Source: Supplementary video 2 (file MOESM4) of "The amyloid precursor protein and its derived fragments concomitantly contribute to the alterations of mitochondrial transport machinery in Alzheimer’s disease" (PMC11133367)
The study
The authors ask whether APP, and the fragments cut from it, affect the proteins that move mitochondria along microtubules or anchor them. They use cell lines, mouse models and human brain samples.

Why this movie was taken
Mitochondria in the neuroblastoma cells were too densely packed to track, so time-lapse imaging was done in mouse embryonic fibroblasts (MEFs), whose mitochondrial network is flat. The supplement describes two paired comparisons: control versus APPKO (lacking APP and the related APLP1 and APLP2), and control versus PSDKO (lacking presenilins 1 and 2, components of γ-secretase, which cuts APP). There are four files and this one shows a single unlabelled panel. From file order it is probably the APPKO cell, but the genotype is not certain. Red is taken to be mitochondria; the label used in MEFs is not stated in the available text. Scale bar 10 µm; 18 frames; frame interval not given.

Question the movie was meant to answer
How do mitochondria in this cell behave over time, and how much do they move?

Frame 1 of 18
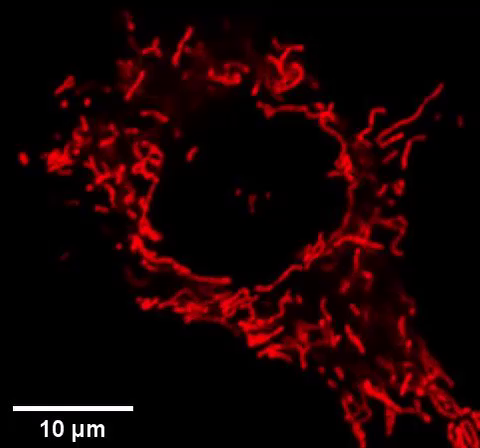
This fibroblast distributes its mitochondria by balancing pulling against holding. In mammalian cells generally, Miro and TRAK adaptors on the outer membrane recruit kinesin-1, which carries mitochondria outward along microtubules, and dynein, which returns them toward the cell centre. Anchors such as syntaphilin, best known from neurons, and contacts with the ER or actin hold others in place, while fusion and fission set their length. The experiment asks whether APP or its fragments shift that balance; this cell probably lacks the APP family, though its genotype is unconfirmed.

At the start, the mitochondria are spread through the cytoplasm rather than collapsed around the nucleus. Long tubules hug the edge of the dark, unlabelled nucleus, which is roughly 16 µm across, and others fill the broad process leaving the cell body, many lying along its axis as they would if following microtubules. The few faint spots over the nucleus are probably mitochondria lying above or below it. Dots, short rods, branched pieces and tubules of several micrometres coexist, so the population is partly fragmented but not wholly broken up, although a thin optical section can make continuous tubules look cut. One frame cannot separate moving from anchored mitochondria; the separate rods at the thin periphery should reveal transport most clearly.

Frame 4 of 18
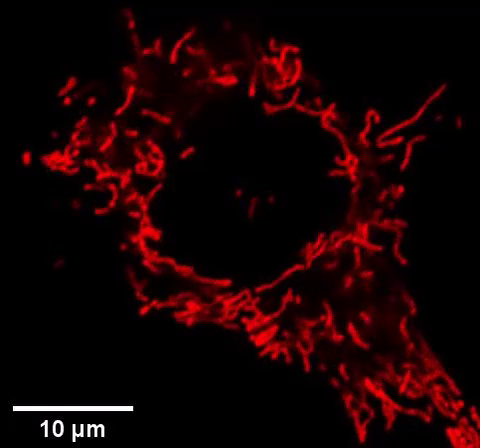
The fibroblast holds most of its mitochondria in place over this interval. The tubules along the lower nuclear edge and the rods in the process bend or swing but keep their neighbours, which suggests tethering, by the cytoskeleton, the ER or network connections, with motors tugging on parts of them. A few go further. One separate rod above the left side of the nucleus slides about 1.3 µm along its own axis, nearly all of it in one step, as a motor-driven mitochondrion would. At the cell edge beyond the lower right of the nucleus, a short curved tubule pushes its free tip out by about 0.8 µm while its base stays put, consistent with a motor pulling one end. The long straight tubule farther up the same edge does not lengthen, so pulling acts on individual mitochondria rather than on the whole margin.

Shape changes too: a side branch appears on the tubule along the upper nuclear edge, and two pieces left of the nucleus now look like one hook. Fusion could explain the hook, but so could overlap or a shift in depth. No mitochondrion visibly makes a long run, and without the frame interval these displacements give no speeds.

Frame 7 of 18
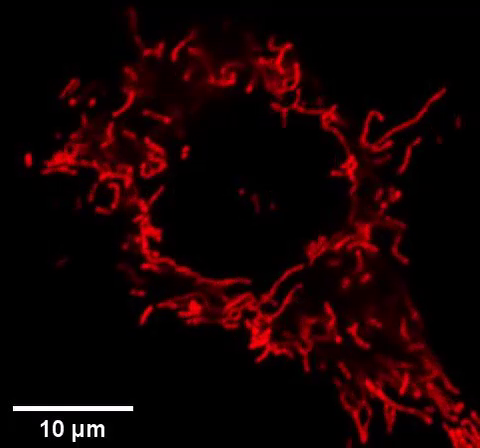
The fibroblast now releases one mitochondrion into transport while the rest stay held. In the thin cytoplasm at the cell edge right of the nucleus, a small isolated mitochondrion that had sat still sets off along the margin, covering nearly 2 µm in two steps and first veering slightly inward. It keeps about the same size and brightness and has no visible link to a neighbour, so motor-driven transport fits, although tracks and motors are unlabelled.

Elsewhere pulling remodels held organelles. The tubule under the nucleus keeps its left part fixed, yet its free tip advances about 1.6 µm along the nuclear edge. It pauses first, makes most of the advance in two steps, and the leading part looks thinner, as if a motor, perhaps kinesin-1, drew membrane along a microtubule; the tubule may also be straightening. At the upper nuclear edge, another tubule puts a thin branch about 1.6 µm long over the nucleus in a single step as its end shortens.

Connections change too. At the cell margin below and left of the nucleus, a rod separates from the tubule it had touched and swings away, by Drp1-driven fission or simply by losing contact. Right of the nucleus, a looped tubule meets the base of the long peripheral one, where fusion or overlap are both possible.

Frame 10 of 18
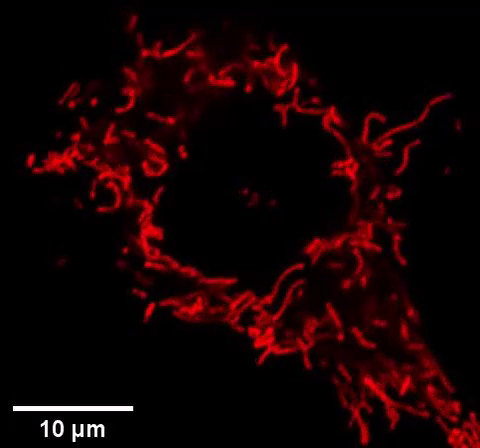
The fibroblast carries one small mitochondrion through a long run and then parks it. The isolated mitochondrion at the cell edge right of the nucleus moves a further 2.5 µm along the margin in one step, bringing its net run to about 4 µm, and then stays put. A fast stretch followed by an abrupt stop fits motor transport that ends in detachment or anchoring; it is followed across that step by its matching size and brightness, with no second candidate nearby.

The held tubule beneath the nucleus does the opposite of its earlier extension: it draws its free tip back about 1.1 µm, mostly over the first two steps, while its left part stays in place. That fits a motor letting go, dynein pulling back or membrane tension recoiling.

The long peripheral tubule right of the nucleus bends its outer end sideways around a nearly fixed base. Its link with the loop it had met grows dimmer, but the two stay side by side, so fusion remains unproven. Near the cell's upper left, a rod swings until its lower end meets a neighbouring piece, and the two look like one tubule by the end, through fusion or overlap. The thin tubule beside them shows a gap, from fission or part leaving the optical section.

Most other mitochondria keep their places.

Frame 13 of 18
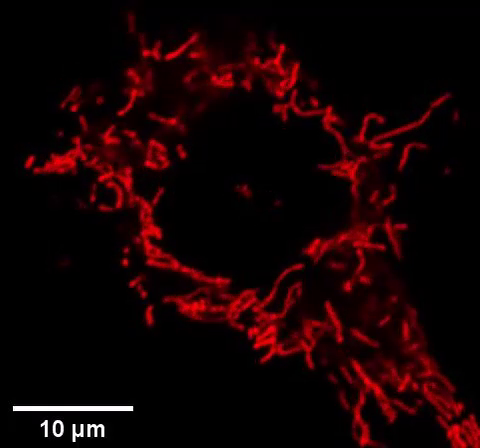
The fibroblast now pulls parts of several mitochondria toward the cell body while most of the population stays in place. In the broad process, a thick tubule advances its nucleus-facing end by about 2 µm, mostly in one step, while its far end barely shifts. This is stretching or straightening rather than wholesale transport. Dynein is a plausible motor, since fibroblast microtubules usually have their minus ends near the cell centre, but a hidden segment rising into focus could contribute. At the right nuclear edge, a mitochondrion pushes a thin tip about 1 µm inward across the nuclear margin.

Neighbours also meet and part. Over or under the nucleus, a faint short rod turns, meets the dot beside it and forms one compact cluster. Below the nucleus, a small neighbour already lying beside the tip of a curved tubule joins it, making a narrow loop. Near the cell's upper left, the rod and the piece it had met draw apart again, so their contact was brief: transient "kiss-and-run" fusion, reported in other mouse fibroblasts (PMC3359327), or simple touching.

The tubule beneath the nucleus retracts only slightly further, and the mitochondrion that ran along the margin stays parked. Pulling against anchors explains most of the motion in this interval.

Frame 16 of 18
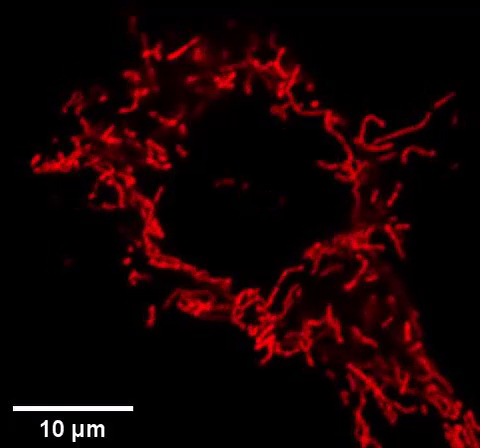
The fibroblast pulls a few small mitochondria apart or along their length while most stay held. The faint cluster above or below the nucleus stays compact at first, then stretches sideways, and ends as a short rod with a separate dot near its starting place. The rod's leading end reaches nearly 2 µm from the original cluster, as if a motor drew it away while the dot stayed anchored. Because a rod and a dot of similar sizes came together to make this cluster, two touching mitochondria parting is the simplest reading; brief fusion followed by Drp1-driven fission would look the same.

At the periphery right of the nucleus, a hooked mitochondrion shortens its inner limb as its outer end advances about 0.7 µm. This suggests outward sliding along a curved track, with kinesin-1 a plausible motor. Just beyond it, the mitochondrion parked at the margin starts to move again, shifting outward by about half a micrometre. The long tubule nearby thins and then shows a gap near its outer end, at about the place where it had bent; fission is plausible, though a thin link could remain below detection.

The inward tip at the right nuclear edge and the narrow loop below the nucleus both persist, so those shape changes are more than brief flickers.

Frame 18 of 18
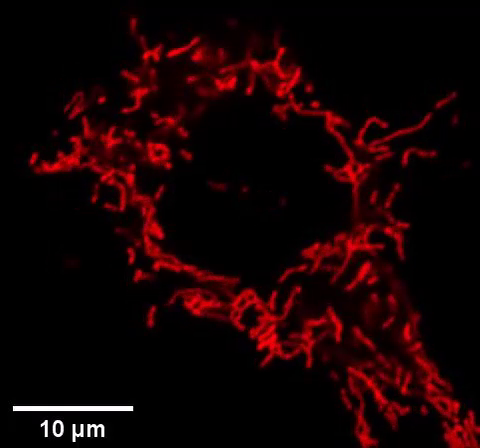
The fibroblast appears to divide one held mitochondrion, while another resumes its travel. Below the nucleus, a tubule with a narrow point separates there in one step, leaving a gap of about 1 µm that persists to the end. Drp1-driven fission fits, with tension perhaps parting the new ends, although a thin link outside the optical section remains possible. At the margin right of the nucleus, the isolated mitochondrion that had run and parked moves about another 1 µm, now outward, so its stop was a pause rather than permanent anchoring.

Nearby, a thin tubule emerges from the cluster at the lower right nuclear edge and advances its tip about another 1 µm toward the base of the process, consistent with motor pulling. The tubule along the lower left nuclear edge extends by roughly 0.6 µm, mostly early, while the inward tip at the right edge withdraws by a similar distance. The rod over the nucleus moves farther from its companion dot, to a gap of about 1 µm, so the two are now clearly separate.

Most neighbours keep their places. The movie therefore shows local remodelling of mostly held mitochondria, with at least one making a stop-and-go run; one cell cannot assign this to APP loss.

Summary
A fibroblast positions its mitochondria by setting motor pull along microtubules against anchoring and network connections, while fusion and fission change their length. This view rests on other work, because neither motors nor tracks are labelled here. No frame interval is given, so times are frame numbers.

At frame 1 the cell has a partly fragmented population around the nucleus and along the process. Most of these mitochondria keep their places to frame 18, while some change locally. The tubule beneath the nucleus extends about 1.6 µm by frame 7, retracts by frame 10 and partly re-extends by frame 18. One small isolated mitochondrion at the right-hand cell margin does travel: it rests to frame 5, runs about 4 µm along the margin by frame 8, parks until frame 14, then moves outward by about 1.5 µm. Near the upper left, two neighbours look joined at frame 10 but separate again from frame 13. Over the nucleus, a rod and a dot meet at frame 11 and part by frame 16. The long peripheral tubule gains a gap at frame 15, and a tubule below the nucleus separates between frames 16 and 17. Fission is plausible for these last two, but part leaving the optical section could look the same. The cell therefore remodels held mitochondria more than it relocates them.

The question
The movie answers this partly. Most mitochondria in this cell bend, stretch and swing around nearly fixed positions. Most of the larger movements are tip or partial displacements of about 1–2 µm (frames 1–7, 7–10 and 10–13), and the rod over the nucleus travels a little over 2 µm (frames 13–18). The clear exception is the isolated mitochondrion, whose 4 µm run in three steps and long pauses look like stop-and-go motor transport. Crowding in the process and a thin optical section could hide other runs.

Many structures share a slight common drift of up to about half a micrometre over the movie, so small displacements are uncertain. Speeds and pause durations cannot be given without the frame interval. The cell in the paired file, probably the control, rearranges more from one frame to the next: about 4% of its mitochondrial area lies in new places per frame, against about 2.5% here, although the two are alike (near 38%) from first frame to last. That is one cell each, with genotype and frame interval unconfirmed, so it hints at slower motion here but cannot show whether APP or presenilin loss changes transport.

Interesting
1. The long peripheral tubule bends sharply near its outer end at frames 9–10 and shows a gap at about that bend from frame 15 to the end. Bending or tension may favour division there; in other cells, tensile force drives DRP1- and MFF-dependent fission of thin mitochondrial tails (PMC10998583). I am confident of the sequence but unsure of the cause. Imaging Drp1, ER and actin in z-stacks would test it.

2. A compact ring lies left of the nucleus at frame 18, but looped mitochondria are present there from frame 1 and a ring is already clear at frame 8. The loops are therefore not a late response to illumination during the movie. Ring-shaped mitochondria can accompany oxidative stress or uncoupling in other cells, yet overlap could imitate a ring, so my confidence in any stress reading is low. Super-resolution imaging and a membrane-potential dye would help.

3. The tubule beneath the nucleus advances and retracts while its left part stays in place (frames 1, 7, 10 and 18), whereas the small isolated mitochondrion travels freely. Opposing motors or elastic recoil against an anchor could explain the reversal, and freedom from network connections could explain the run. I am fairly sure of both movements, but not of the mechanism. Labelled microtubules and acute inhibition of kinesin-1 or dynein could separate these.

